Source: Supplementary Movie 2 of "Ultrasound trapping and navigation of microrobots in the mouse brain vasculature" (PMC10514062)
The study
The authors inject gas-filled, lipid-shelled microbubbles (about 1.1–1.4 µm) into the tail vein of living, anaesthetised C57BL/6 mice. They glue small piezoelectric transducers to the skull and image brain vessels through a cranial window by two-photon microscopy, to test how the bubbles respond to ultrasound.

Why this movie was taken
It is one of the in vivo recordings made with ultrasound, here 490 kHz and 44 V peak-to-peak. It is a single panel after a title card. The microbubbles carry a red fluorescent dye (emission 565 nm); FITC-dextran was also injected, but what each displayed colour shows is not stated for this movie. The matching figure calls the vessel a venule. Printed labels are an arrow for blood flow (left to right), a circle marked "Initial position" and a clock, apparently min:s, reading 01:08 at the end. Captured at 1.5 frames per second, played at 10. Scale bar 30 µm. When the ultrasound was switched on relative to the clock is not stated.

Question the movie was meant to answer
How do microbubbles in a brain vessel with flowing blood behave under ultrasound?

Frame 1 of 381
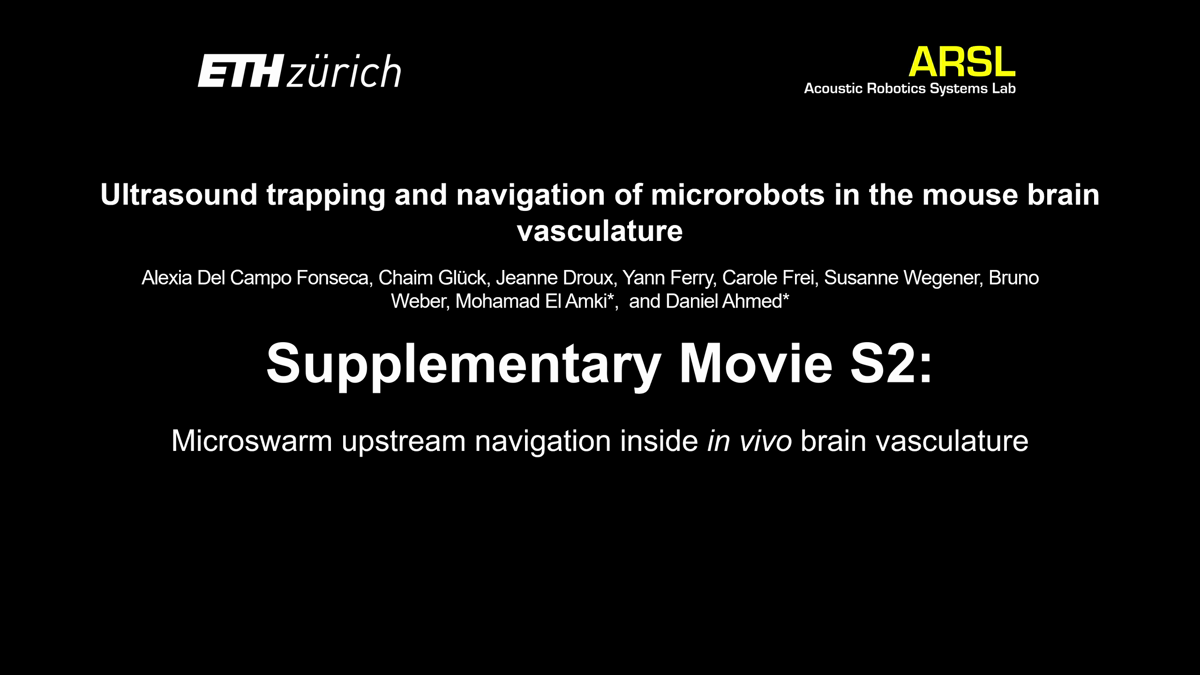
The system is a small cortical vein, a venule, in a living mouse. Its endothelial tube drains blood from the capillary bed, and red cells and plasma are driven through it by the pressure difference between arteries and veins. In vessels like this, flow is generally fastest near the axis and slows toward the wall, where drag on a small particle is weakest. The injected microbubbles, at just over a micrometre, are smaller than a red cell, so without ultrasound they should pass through with the blood.

Their gas core makes them far more compressible than plasma or cells. From other work, bubbles in a sound field pulsate, attract one another through secondary radiation forces, and are pushed along the field or toward a boundary. A cluster held at the endothelium would meet slower flow, and acoustic force there might balance or exceed the drag. The experiment tests whether this can happen against real blood flow, under 490 kHz excitation through the skull.

No vessel, blood or bubbles are visible yet, because this frame is a title card. Its words "upstream navigation" are the authors' claim, to be tested by whether bubble signal gathers and then moves against the marked flow. The starting state of the venule remains unknown.

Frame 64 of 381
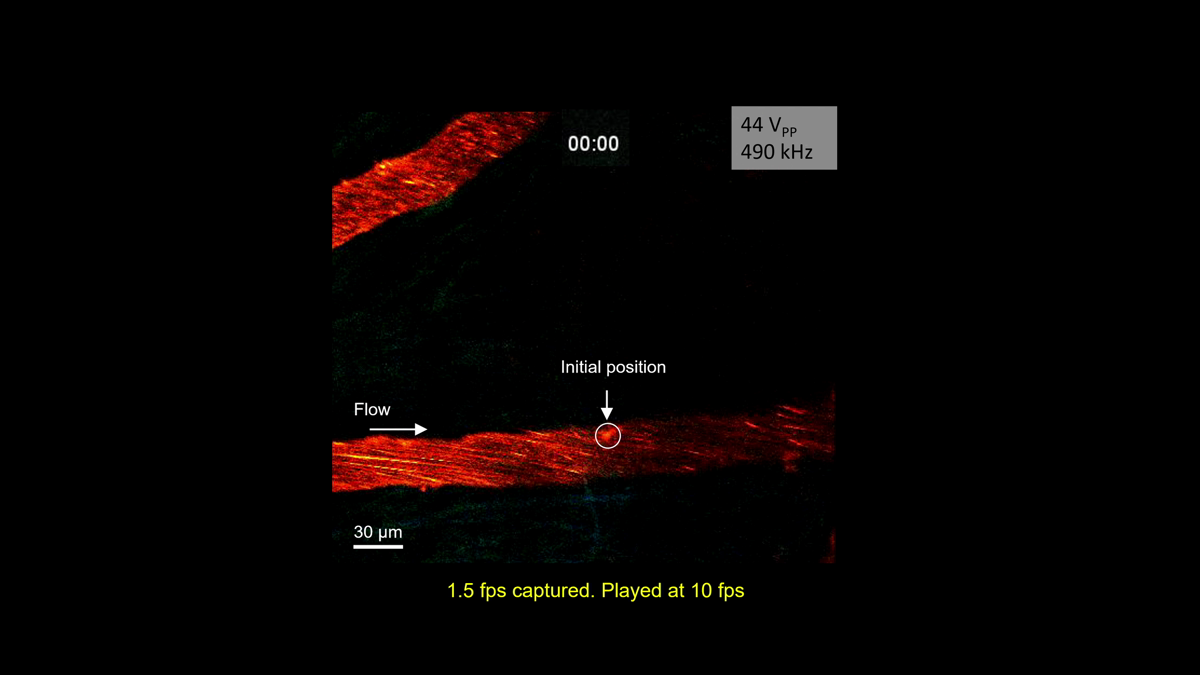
The venule is perfused, and a compact bright body sits against its endothelial wall while the surrounding blood moves. The lumen, about 30 µm wide, is filled with fluorescent streaks. Such streaks arise when cells or particles move during the laser scan, and here they are longest and shallowest toward the vessel interior upstream, consistent with faster flow away from the wall. Dark gaps are probably red cells excluding dye, while bright streaks could be drifting bubbles or plasma between cells.

The circled body stays compact instead of smearing, so it is probably moving much more slowly than the stream. At several micrometres across, it is larger than a single bubble, suggesting a cluster held where drag is weak, although blur or an adherent labelled cell could look similar. Ultrasound settings are printed, but this frame at 00:00 cannot show whether sound gathered it there. It sets the starting point; upstream movement remains to be seen.

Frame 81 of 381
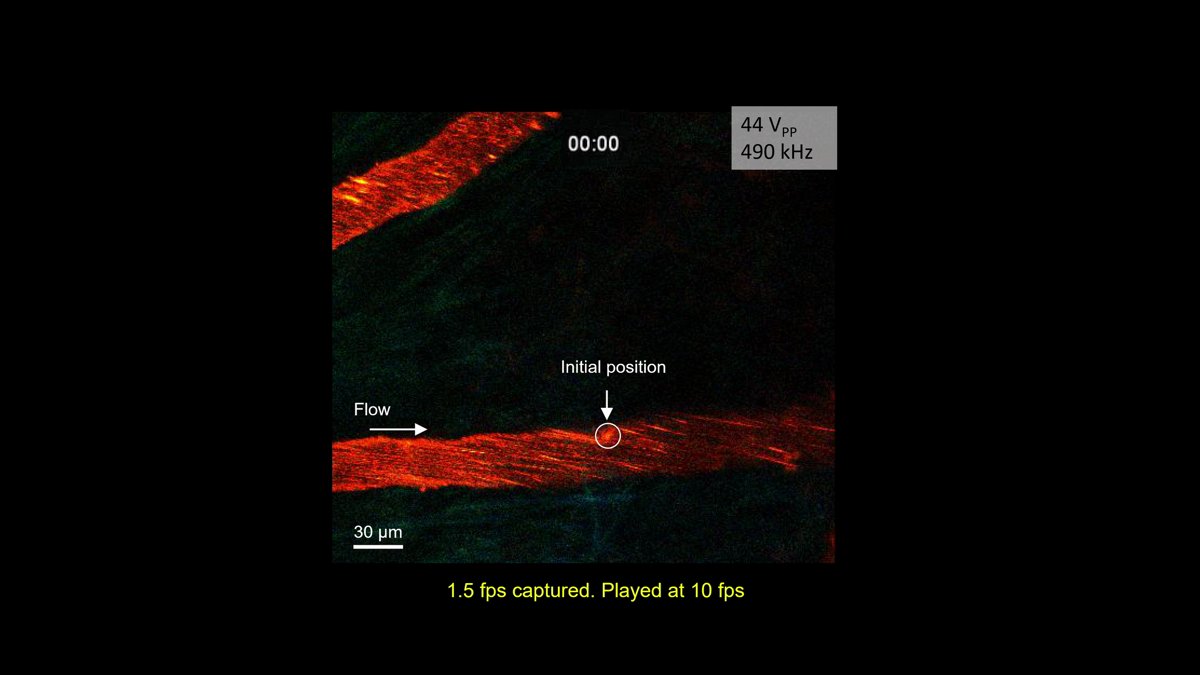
The body at the venule wall holds its place while the blood around it is replaced. The streaks in the lumen have a new arrangement, as they do in the neighbouring vessel, so both vessels are still perfused, yet the compact signal remains inside the circle marking its start. The clock still reads 00:00, so probably no more than a second has passed. Blood in venules this size typically moves hundreds of micrometres to millimetres per second, so a freely carried bubble should have left. Something is therefore resisting drag: acoustic force pressing a bubble cluster to the endothelium is plausible, but simple adhesion would look the same. No upstream step is visible yet.

The very long streaks upstream have not persisted, so my earlier inference of faster central flow rests on weak evidence. The faint tissue signal rises broadly rather than around the venule, which points to image noise or display contrast rather than dye leakage.

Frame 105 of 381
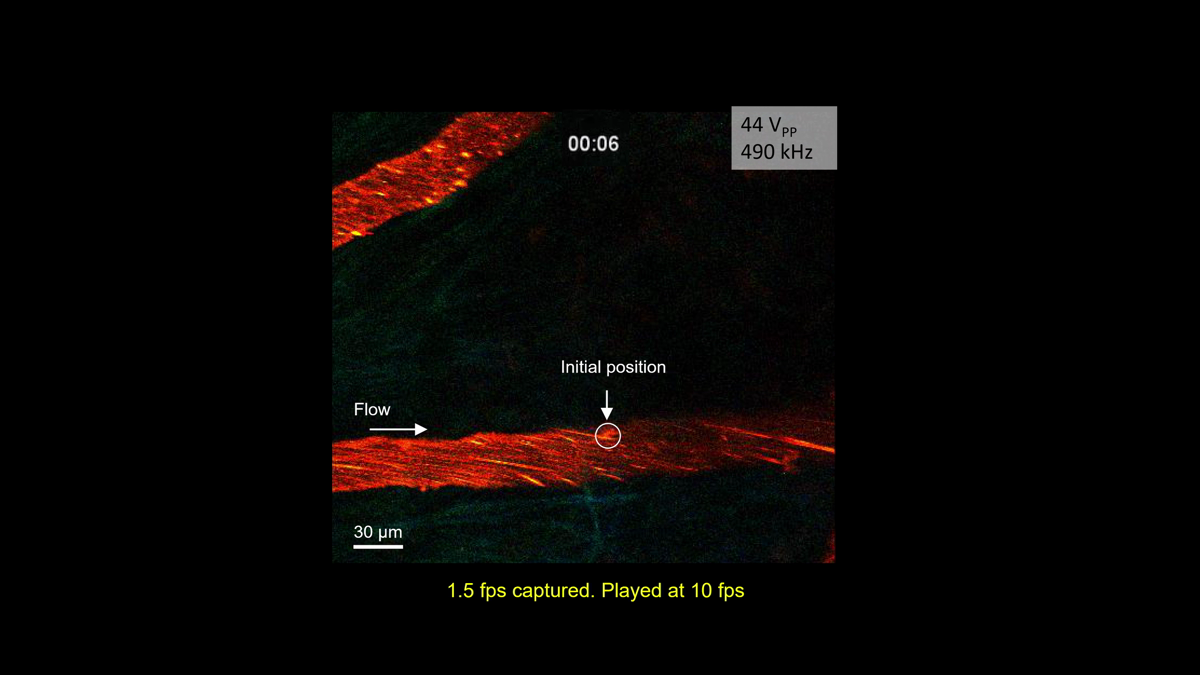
The compact body is still held at the venule wall about six seconds later, while blood keeps streaming past it. Lumen streaks rearrange from one moment to the next, but the body stays inside its starting circle, so sustained retention is now better supported than a chance slow passage. At typical venular speeds, free bubbles would cross this roughly 300 µm segment in about a second or less. At 00:06 the circled signal looks more drawn out along the vessel. A passing particle overlapping it, or a small change in the cluster's shape, could explain this, and one frame does not establish a step upstream.

The hold implies that drag is being balanced, either by acoustic force plus wall friction or by attachment to endothelium; only later movement against flow would favour an active acoustic drive. Bright, compact spots in the neighbouring vessel change between frames, so they are probably passing bubbles or clusters, not a lasting accumulation.

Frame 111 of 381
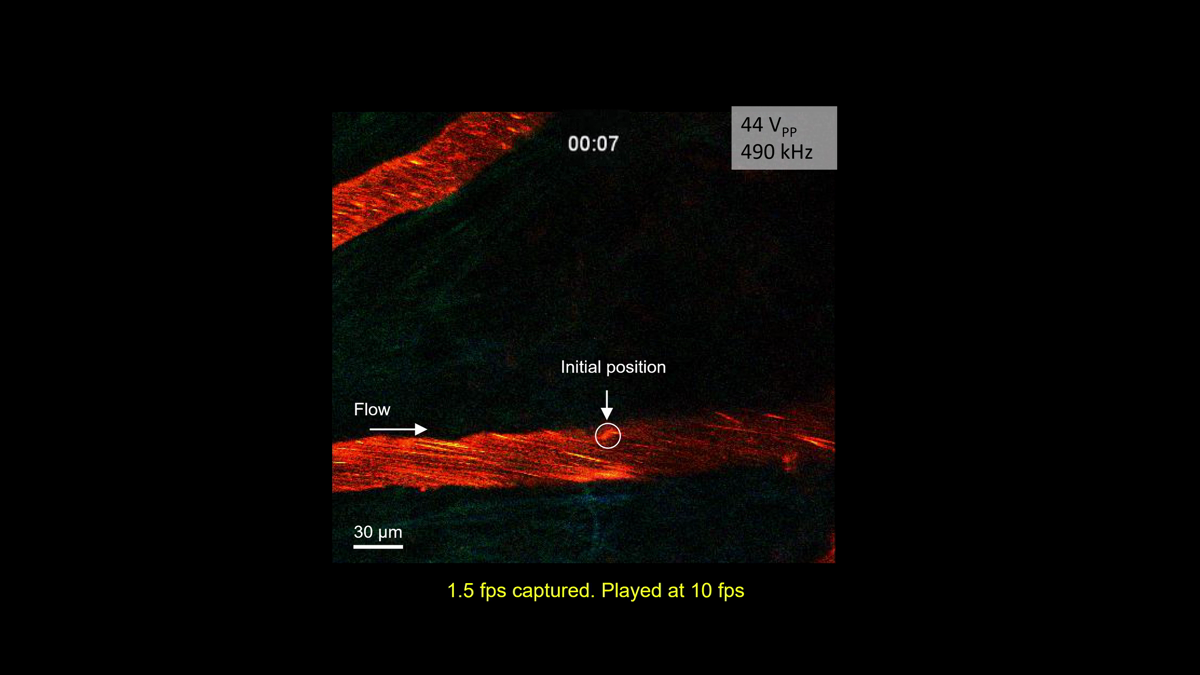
The body at the venule wall is still held within its starting circle as fresh blood passes, with no net upstream step over roughly the next second. The streak that crossed it at 00:06 has gone, so that part of the signal was a passing particle, but the body itself keeps an oblique, elongated shape, leaning away from the wall and nearly twice as long as wide. A lasting shape of this kind could be a loose group of bubbles or an attached cell. Drag and the retaining force remain balanced, which fits either an acoustically pressed cluster or simple attachment to endothelium.

A second irregular signal near the opposite wall, further downstream, has also stayed put while the streaks around it changed. It could be another retained cluster, an adherent labelled cell or a fixed feature of the vessel wall; if it never moves, it will be a useful reference against tissue drift. The bright patch now along that wall appears only at this moment, so it is probably passing material. The neighbouring vessel's bright spots have cleared, supporting transit there rather than accumulation.

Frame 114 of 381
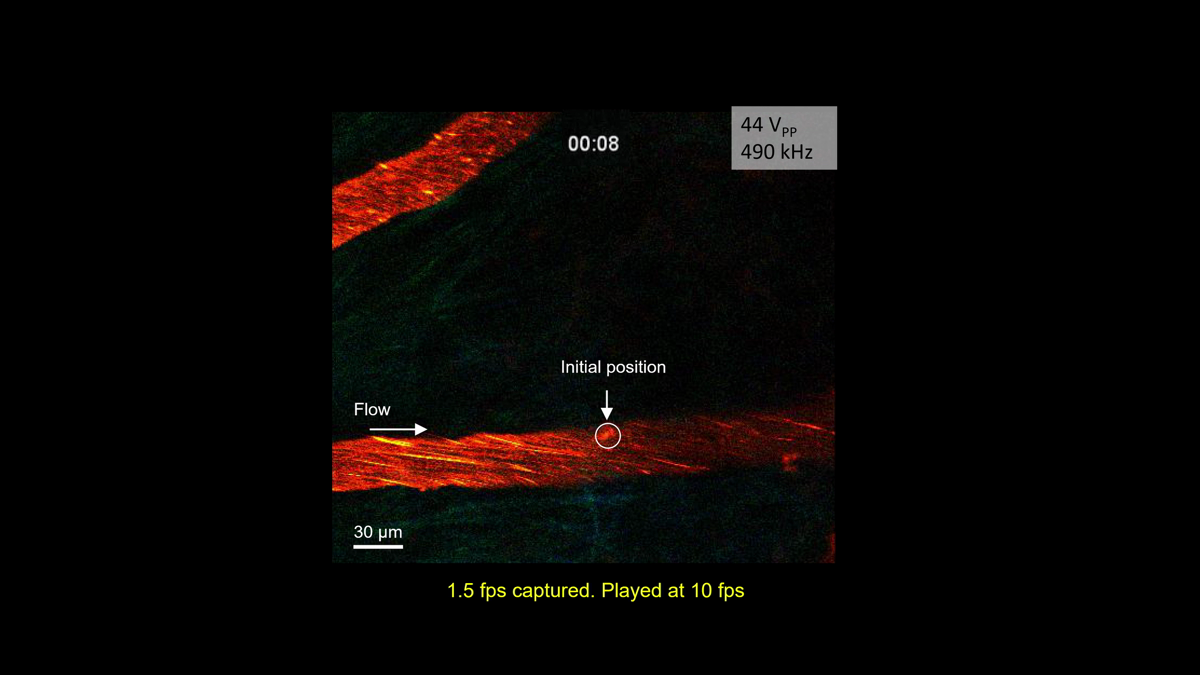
The venule's flow and the retaining force on the circled body are still in balance: over about another second the body stays against the wall, with no net upstream step. Its outline is slightly rounder, but that is within the frame-to-frame flicker, so it gives no evidence that the possible cluster is growing, shedding bubbles or rolling.

The blood has again been replaced around it. The bright patch along the opposite wall has gone, confirming that it was passing material, and new bright streaks now run close to the body's own wall upstream. If these are bubbles, they are travelling in the layer where a held cluster could attract them through secondary acoustic forces, but no capture is visible.

The irregular signal downstream near the opposite wall also remains fixed. Because two objects are now stationary in the same flow, retention alone cannot distinguish acoustic trapping from adhesion; movement of the circled body relative to that signal would be more telling.

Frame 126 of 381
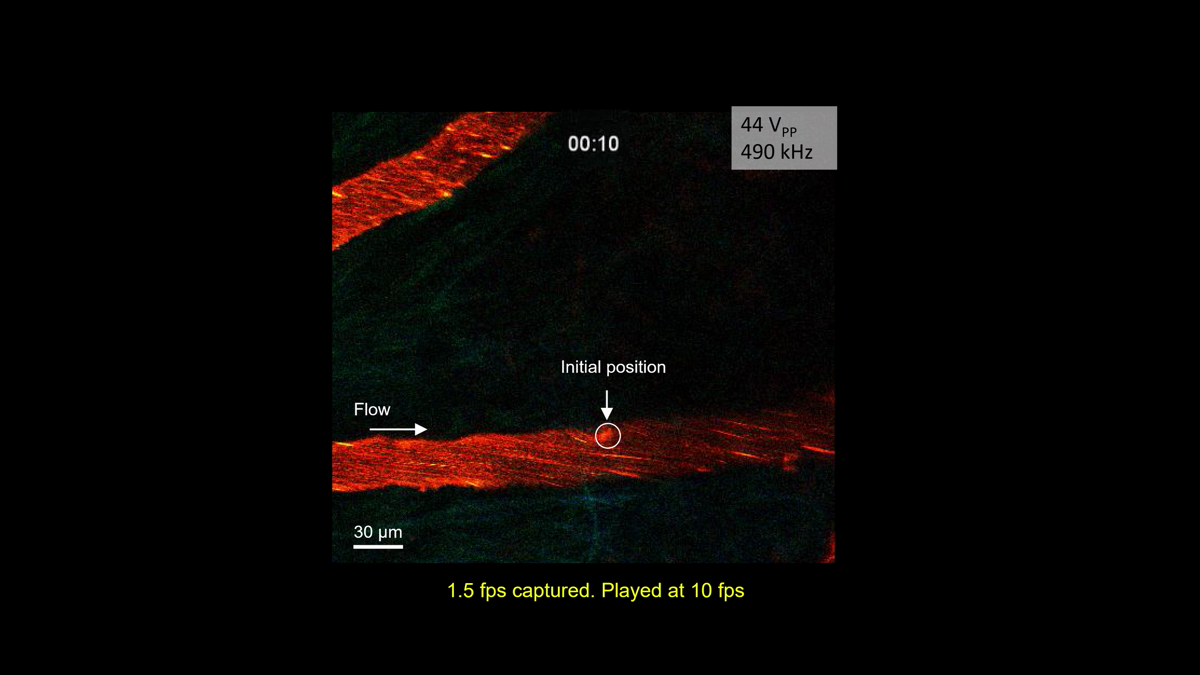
The body is beginning to shift upstream along the venule wall. Having held still for eight seconds, it moves about 2 µm against the blood between 00:08 and 00:10, still inside its starting circle, while the signal near the opposite wall stays fixed. The displacement is small but steady across successive images. Whatever retains the body therefore now slightly exceeds drag, and simple passive attachment no longer explains its behaviour; an acoustic push along endothelium or an actively crawling cell could.

The bright streaks that ran along its own wall have been swept on, and other bright material has passed just beside it, yet the body has not lastingly brightened. If that material included bubbles, none was visibly captured. For a body a few micrometres across in near-wall flow of hundreds of micrometres per second, I would guess a drag of roughly tens of piconewtons, a load that a few adhesive bonds, or acoustic force with wall friction, could resist.

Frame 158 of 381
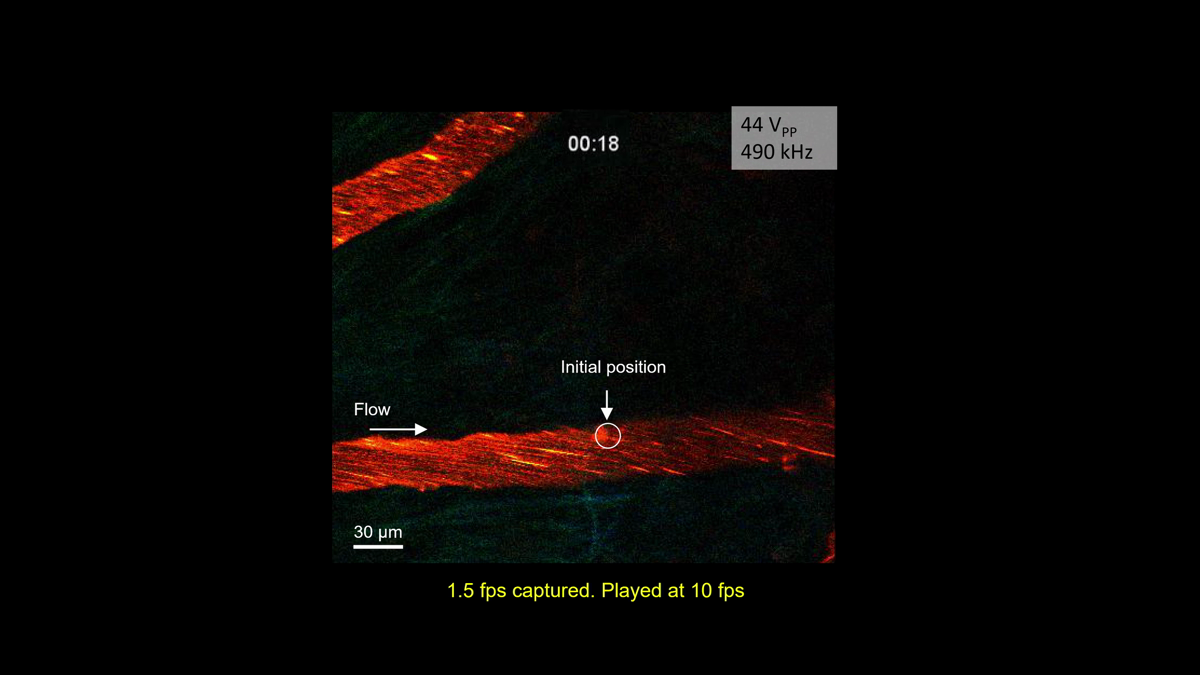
The body creeps upstream and draws itself into a rounder form at the venule wall. Between 00:10 and 00:18 it goes from about 2 to about 4 µm from its start, slowing from roughly 0.4 to under 0.2 µm/s, and its signal comes to fill the upstream half of the circle while the downstream half now shows ordinary lumen. Its brightness is unchanged, so this is neither loss of signal nor defocus, and the signal near the opposite wall downstream has not followed it. The oblique, stretched shape has become compact, as a cluster might when it packs against endothelium or a cell when it changes its contact with the wall.

At 00:14 a second compact bright spot appeared at the same wall, roughly 15 µm upstream, then was gone a second later. Its little-smeared shape suggests a bubble or small cluster briefly slowed near the endothelium, where drag is low. Because the circled body was still present, this was not its upstream jump. The body did not brighten afterward, so a merger is unsupported; the spot was probably swept on.

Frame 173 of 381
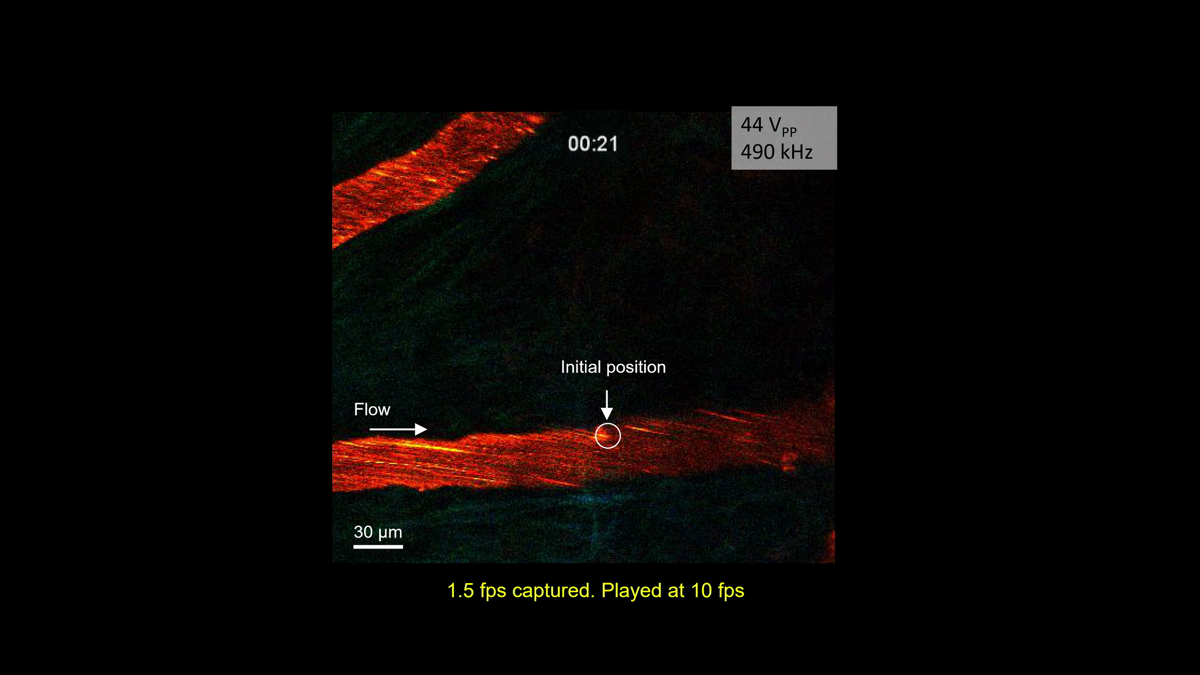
The body moves very little over these three seconds, holding about 4 µm upstream of its starting point while blood flows freely past it. Its rounded signal stays against the upstream edge of the circle, so the displacement gained since 00:08 is kept rather than lost. The short bright line inside the circle at 00:21 is a separate streak crossing the body, probably a passing particle, and does not mark a return. Drag and the driving or retaining force are nearly balanced again.

At 00:20 a bright streak lay at the wall just upstream, tilted more steeply than the streaks deeper in the lumen and dipping toward the interior as it neared the body. In a line-by-line scan a steeper streak suggests a slower particle, so this was probably a bubble or small cluster carried through the slow near-wall layer and steered around an obstruction. By 00:21 it had gone, and no lasting brightening shows capture. The fixed signal downstream has not shifted, so tissue drift is not masking a move.

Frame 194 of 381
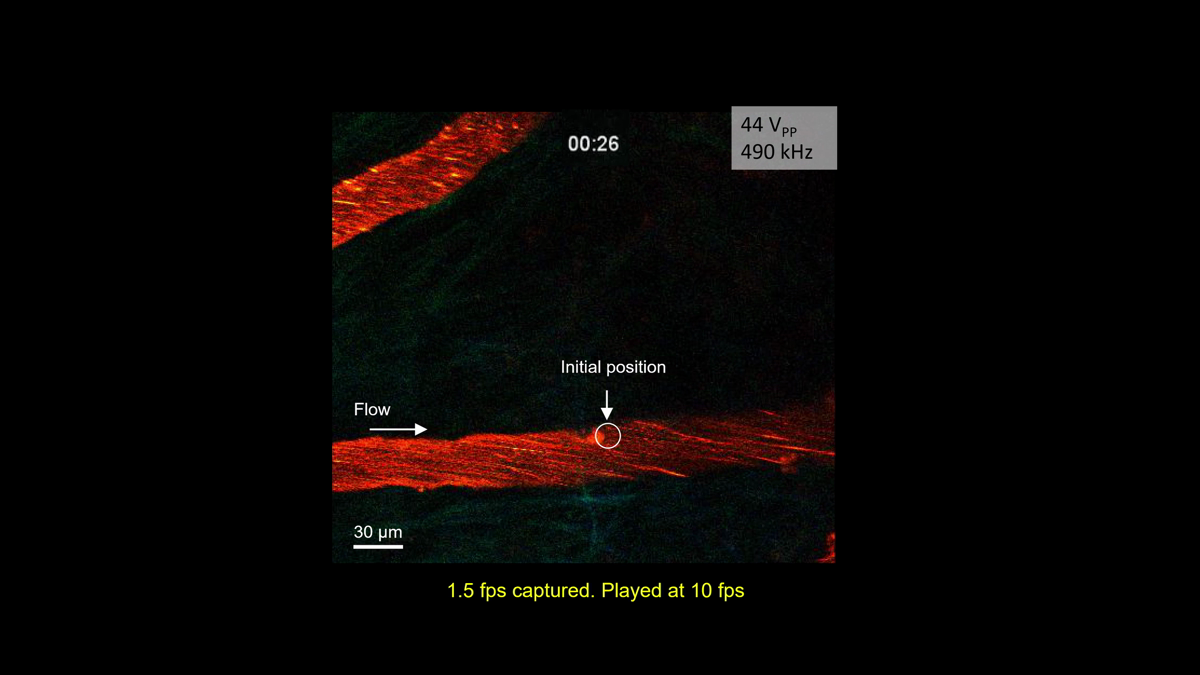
The body is again creeping upstream along the venule wall, and by 00:26 it is speeding up. Over these five seconds it advances from about 4 to 6 µm from its start, so its rounded signal comes to straddle the upstream edge of the circle while the downstream half shows only lumen. It also shifts slightly toward the vessel interior. The signal near the opposite wall has not followed, so tissue drift does not explain the movement.

The average is only a few tenths of a micrometre per second. Passive adhesion would not carry a body against blood flow, so an acoustic push with rolling or sliding on endothelium is plausible, as is an actively crawling leukocyte; under flow in culture, neutrophils crawl against the stream about as often as with it (PMC10503216). A small dark notch in the lumen edge can now be made out just upstream of the body, so something that excludes the dye may lie there. A bright streak crossed the circle at 00:24 and was gone a second or two later, with no lasting brightening to suggest capture.

